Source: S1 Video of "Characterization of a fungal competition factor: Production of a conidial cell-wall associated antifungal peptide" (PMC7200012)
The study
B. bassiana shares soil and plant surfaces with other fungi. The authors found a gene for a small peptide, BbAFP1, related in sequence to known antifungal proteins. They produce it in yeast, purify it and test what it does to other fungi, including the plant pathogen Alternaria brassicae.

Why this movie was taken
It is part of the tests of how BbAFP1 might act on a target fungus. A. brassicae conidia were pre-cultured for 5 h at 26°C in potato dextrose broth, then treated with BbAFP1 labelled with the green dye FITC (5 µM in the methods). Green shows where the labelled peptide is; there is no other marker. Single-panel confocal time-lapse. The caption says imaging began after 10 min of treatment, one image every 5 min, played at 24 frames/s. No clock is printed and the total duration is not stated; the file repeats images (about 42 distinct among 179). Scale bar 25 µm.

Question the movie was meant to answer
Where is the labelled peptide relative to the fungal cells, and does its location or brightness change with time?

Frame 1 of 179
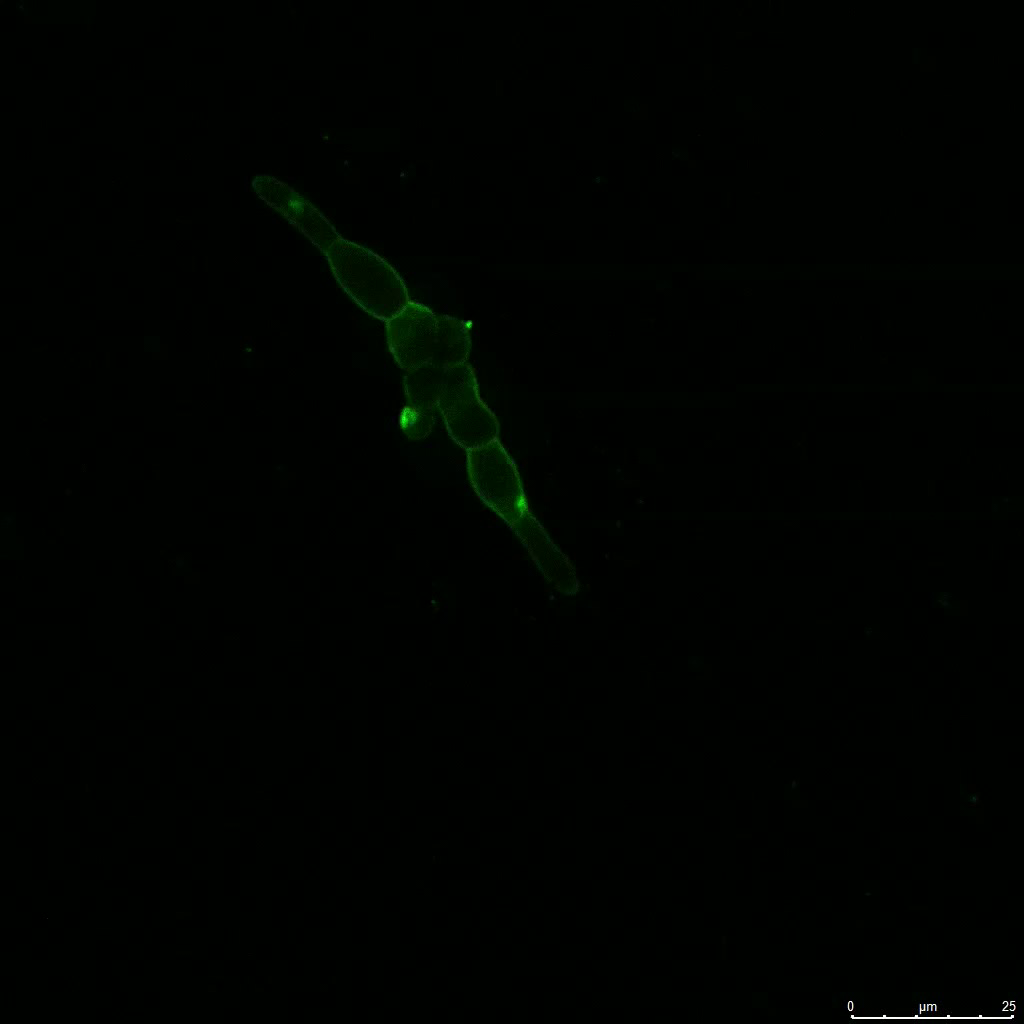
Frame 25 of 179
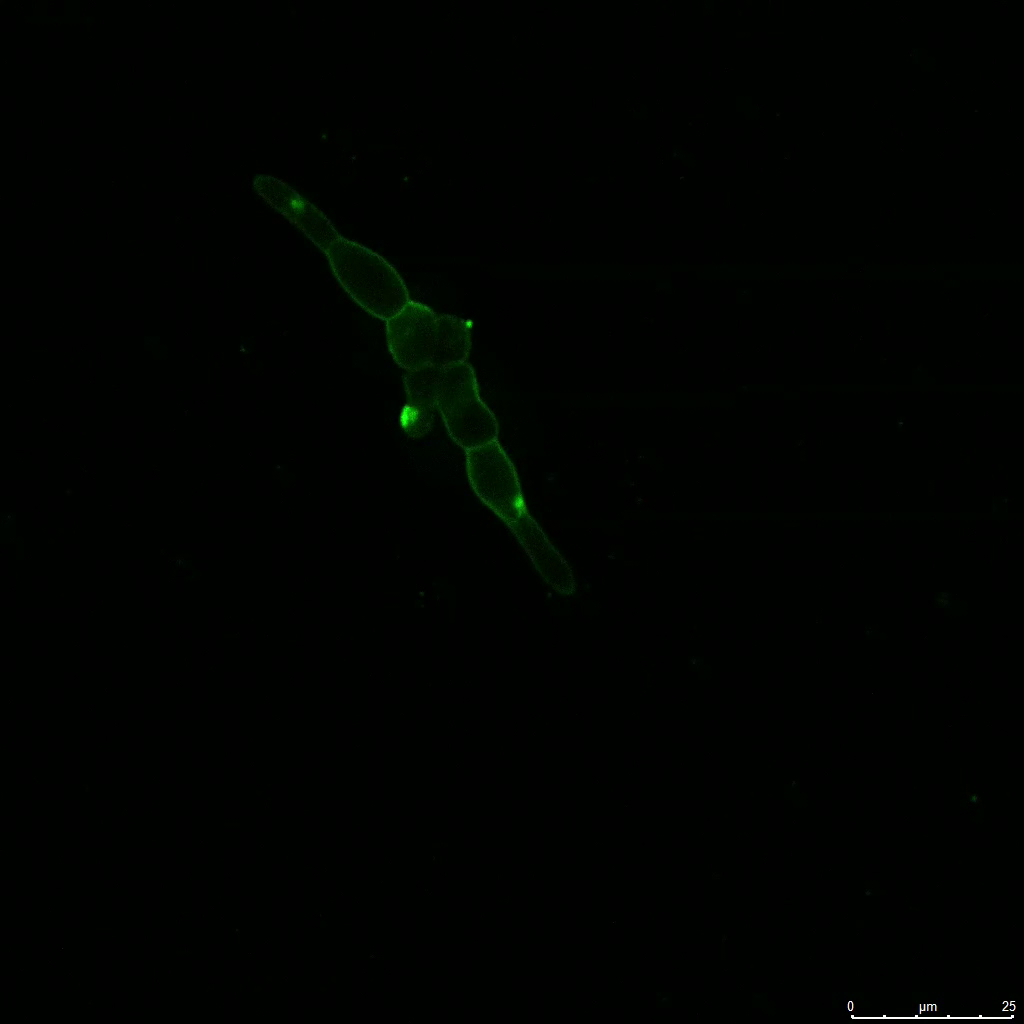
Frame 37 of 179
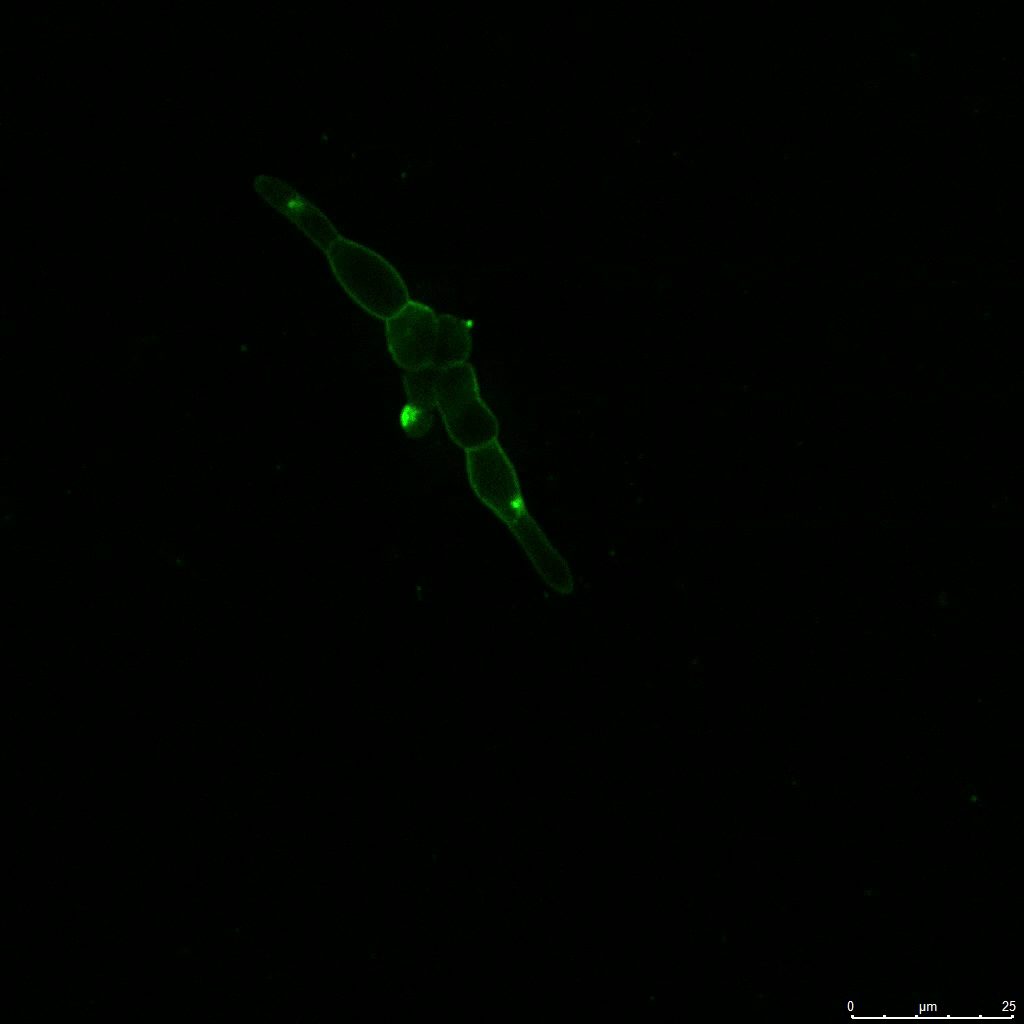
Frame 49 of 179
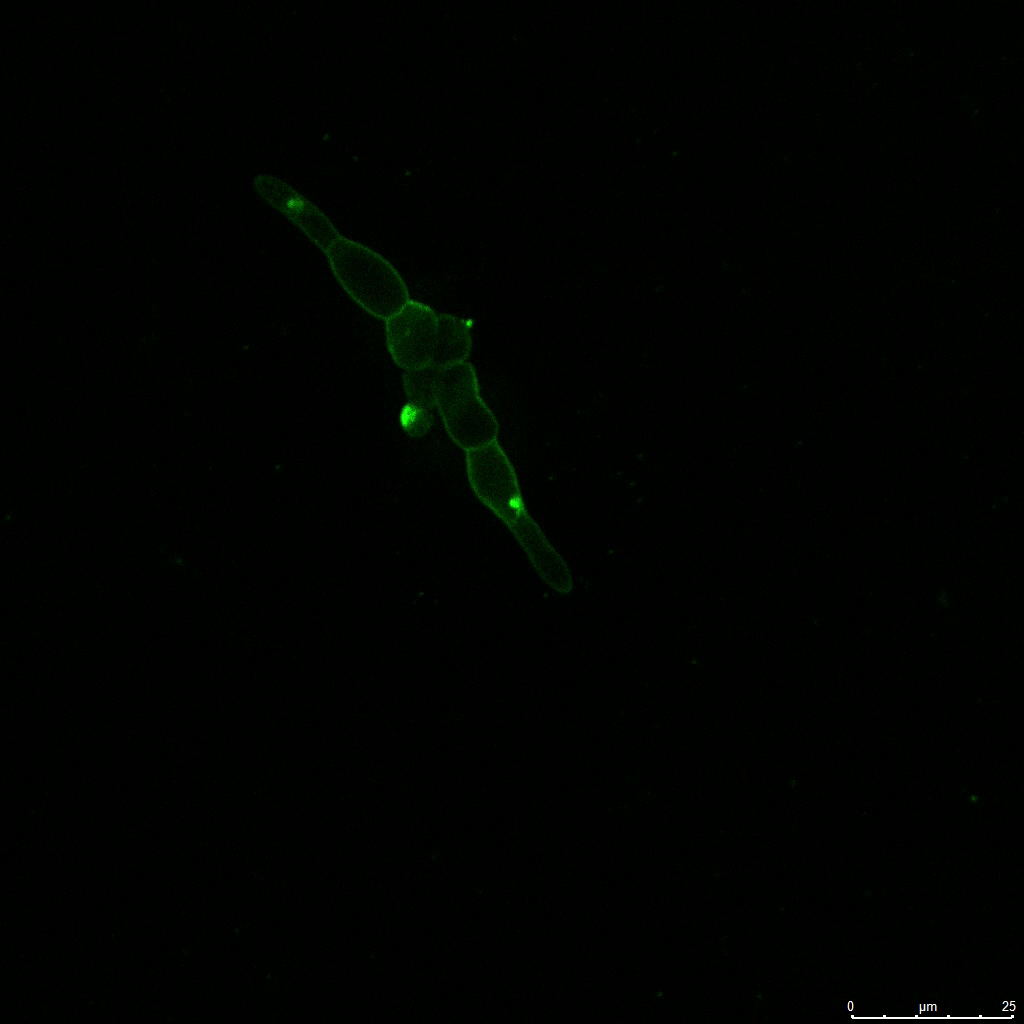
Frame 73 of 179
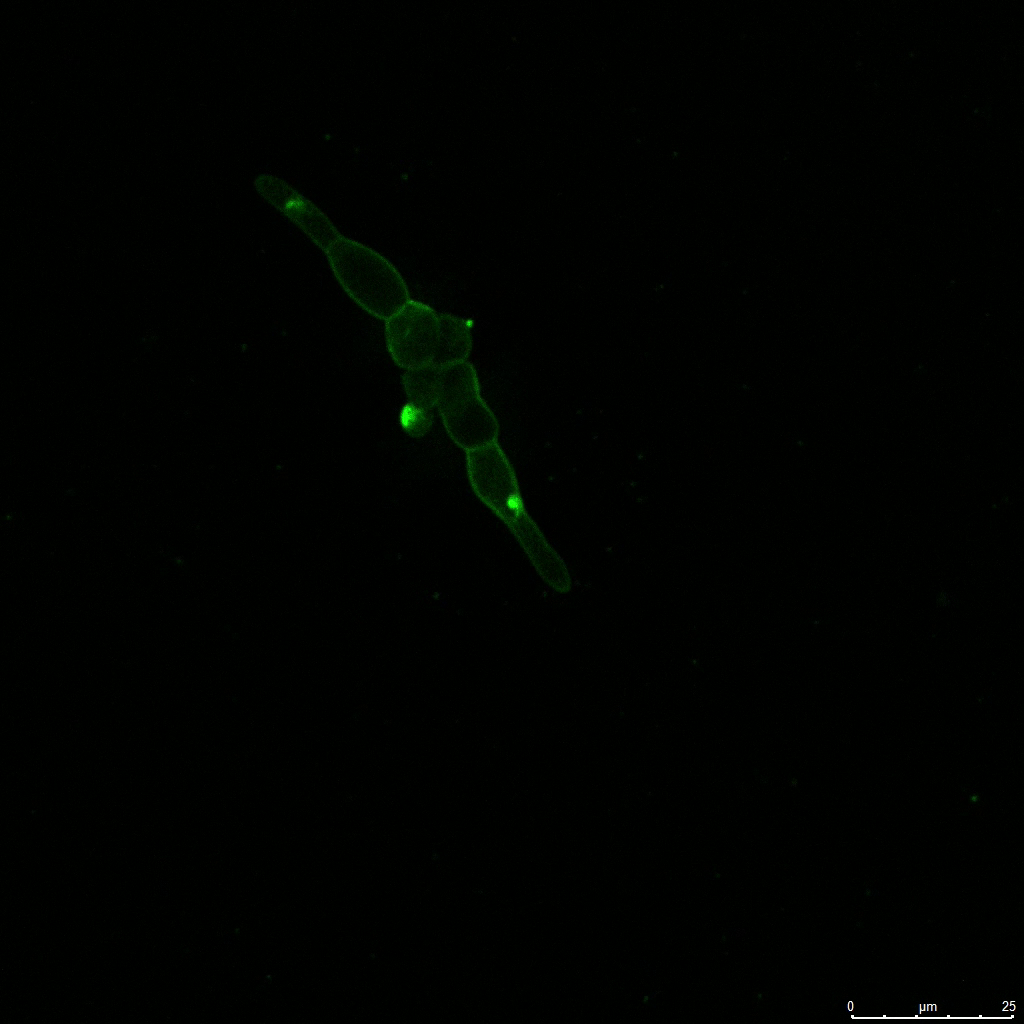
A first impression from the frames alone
The susceptible cell narrows before peptide visibly floods it. Seen, from measurements in the notes: this swollen compartment is about 6% narrower by frame 49 and about 10% by frame 73, while its interior is still mostly dim, and reaches about 20% by the end; its tube tip draws back slightly. The neighbour keeps its width. Inference: the cell may lose ions, water and turgor through lesions too small to admit peptide, so ionic leakage would precede peptide entry. Tilt or focus change could contribute, but would have to affect neighbours differently.

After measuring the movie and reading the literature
Germ tubes shrink before peptide fills them
In one fungal germling treated with a fluorescent antifungal peptide, both outgrowths that fill with peptide do most of their narrowing (about 13 to 18 percent in width) before they are half filled, while the two intact cells beside them do not narrow lastingly.

First what is missing: there is no z-stack, matched untreated germling, leak dye or osmotic test, and the one pressure gauge I could try, septum curvature, showed no trend. The cause is therefore inferred.

The narrowing itself is visible, in one germling. Two arms eventually fill with labelled peptide, and both narrow and draw back about 1.5 µm. The lower swollen compartment loses about 5.5% of its width by frame 49, 7.5% by 73 and 13% by 109, and then stays flat. Its tube loses about 15%. The upper tube, not listed by the first reader, loses about 18%, mostly between frames 97 and 133. The 10% and 20% quoted for frame 73 and the end are too large. Neither of the two adjacent cells narrows lastingly. The lower neighbour does dip 3.6% at frame 49 by one threshold, so the early difference is only 2-4%, and other measures make the neighbours slightly wider by the end.

The order holds approximately. When each segment has reached half of its final interior brightness, 70-100% of its narrowing is done, in 3 of 3 segments. Only the lower swollen compartment stops before filling properly; the lower tube keeps narrowing afterwards, and the upper tube narrows and fills together for part of the time.

Narrowing does not precede all peptide entry. A bright spot lies at the lower neck in frame 1 and grows throughout, and the dim interior rises relative to its bleaching neighbour from about frame 37-49. Lesions that admit ions but exclude peptide are not supported; a local leak at the spot fits as well.

Focus or tilt remains the main artefact. One wall does most of the moving, and two specks change brightness over time. Against it, edges stay equally sharp from frame 49 to 109, and both arms shorten while adjacent cells do not. Early frames are coded more smoothly, so part of the first 5% is uncertain.

The other movies do not repeat it: 0 of 5 widths narrow lastingly in S2 with peptide and 0 of 3 in S3 without, both short. S2 argues against narrowing as an immediate effect.

The paper reports depolarisation within minutes, later dye entry and released contents, but I found no mention of shrinkage. Shrinkage under antimicrobial peptides is already listed in a review, and ion leakage without peptide passage is known in vesicles. What may be new is the order of width loss and filling in individual compartments. Best reading, about 55%: turgor loss largely before bulk filling.

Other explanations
1. Focus change, tilt or roll, about 20%. For: single plane; in the lower cell one wall moves about 6 px and the other about 0; a fixed debris speck brightens from 8 to 31 by frame 49 while another bright speck fades from 252 to 186, so focus may have shifted, although coding quality also changes early. Against: edge sharpness of narrowing cells stays at 2.0-2.25 px from frame 49 to 109, like their neighbours; both arms narrow and shorten while adjacent cells do not. Tilt of the arms alone is not excluded.
2. Early coding artefact. Before about frame 49 frames are smoother, and edges sharpen in all five segments between frames 37 and 49 (for example 2.62 to 2.0 px in the lower tube). Part of the first 5% may be this. It cannot explain the narrowing after frame 49, about 10% or less likely for the whole effect.
3. Narrowing is concurrent with local peptide entry, not before it: about 50%, and compatible with turgor loss. For: growing spot; lower interior rises against a dimming neighbour from about frame 37-49. Against: upper tube interior is flat to frame 97 with width already down 6-8%.
4. Ageing, light damage or evaporation, about 10%. For: no matched untreated control. Against: 2 of 2 neighbours in the field do not shrink lastingly.
5. Plasmolysis (protoplast leaves the wall), about 5%: the labelled outline itself moves and I saw no second outline.

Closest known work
PMC7200012 (source, opened): same movie; depolarisation, ROS, later PI entry; no width reported in what was read.
PMC3418630 (opened, passages), the nearest: review of live imaging of antimicrobial peptides; lists cell enlargement/shrinkage as known effects, and PAF26 entering vacuoles that expand, then the cytoplasm at death. What is left as new: the order of width loss and peptide filling, compartment by compartment, in one germling.
PMC12595498 (opened, passages): peptides make model vesicles ion-permeable without necessarily penetrating the membrane. Same: ions can move first. Different: vesicles, not fungi.
PMC3549957 (opened): PAF26 motifs; the passages returned had nothing on shrinkage.
PMC3853197 and PMC11242853 (abstracts only): MtDef4 permeabilises and enters Fusarium; human defensins kill without permeabilisation, dependent on potassium.
Searches found no paper tracking compartment width against labelled peptide entry; the search covers titles and abstracts of open papers only.

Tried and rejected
Septum curvature as a pressure gauge: no trend in either septum (lower 1.9 to 1.1 px and noisy, upper about 2 px throughout). Peak-to-peak width rejected once granules appear. Threshold 25 fails in the lower and upper tubes and threshold 18 in the far upper tube, because walls are too dim; only the lower swollen cell and the two neighbours are valid at all three thresholds. The far upper tube at threshold 12 reads 0.71 but moves out of the sampling line. A true 5 min clock could not be recovered. Fig. 3A was not measured: too few pixels.

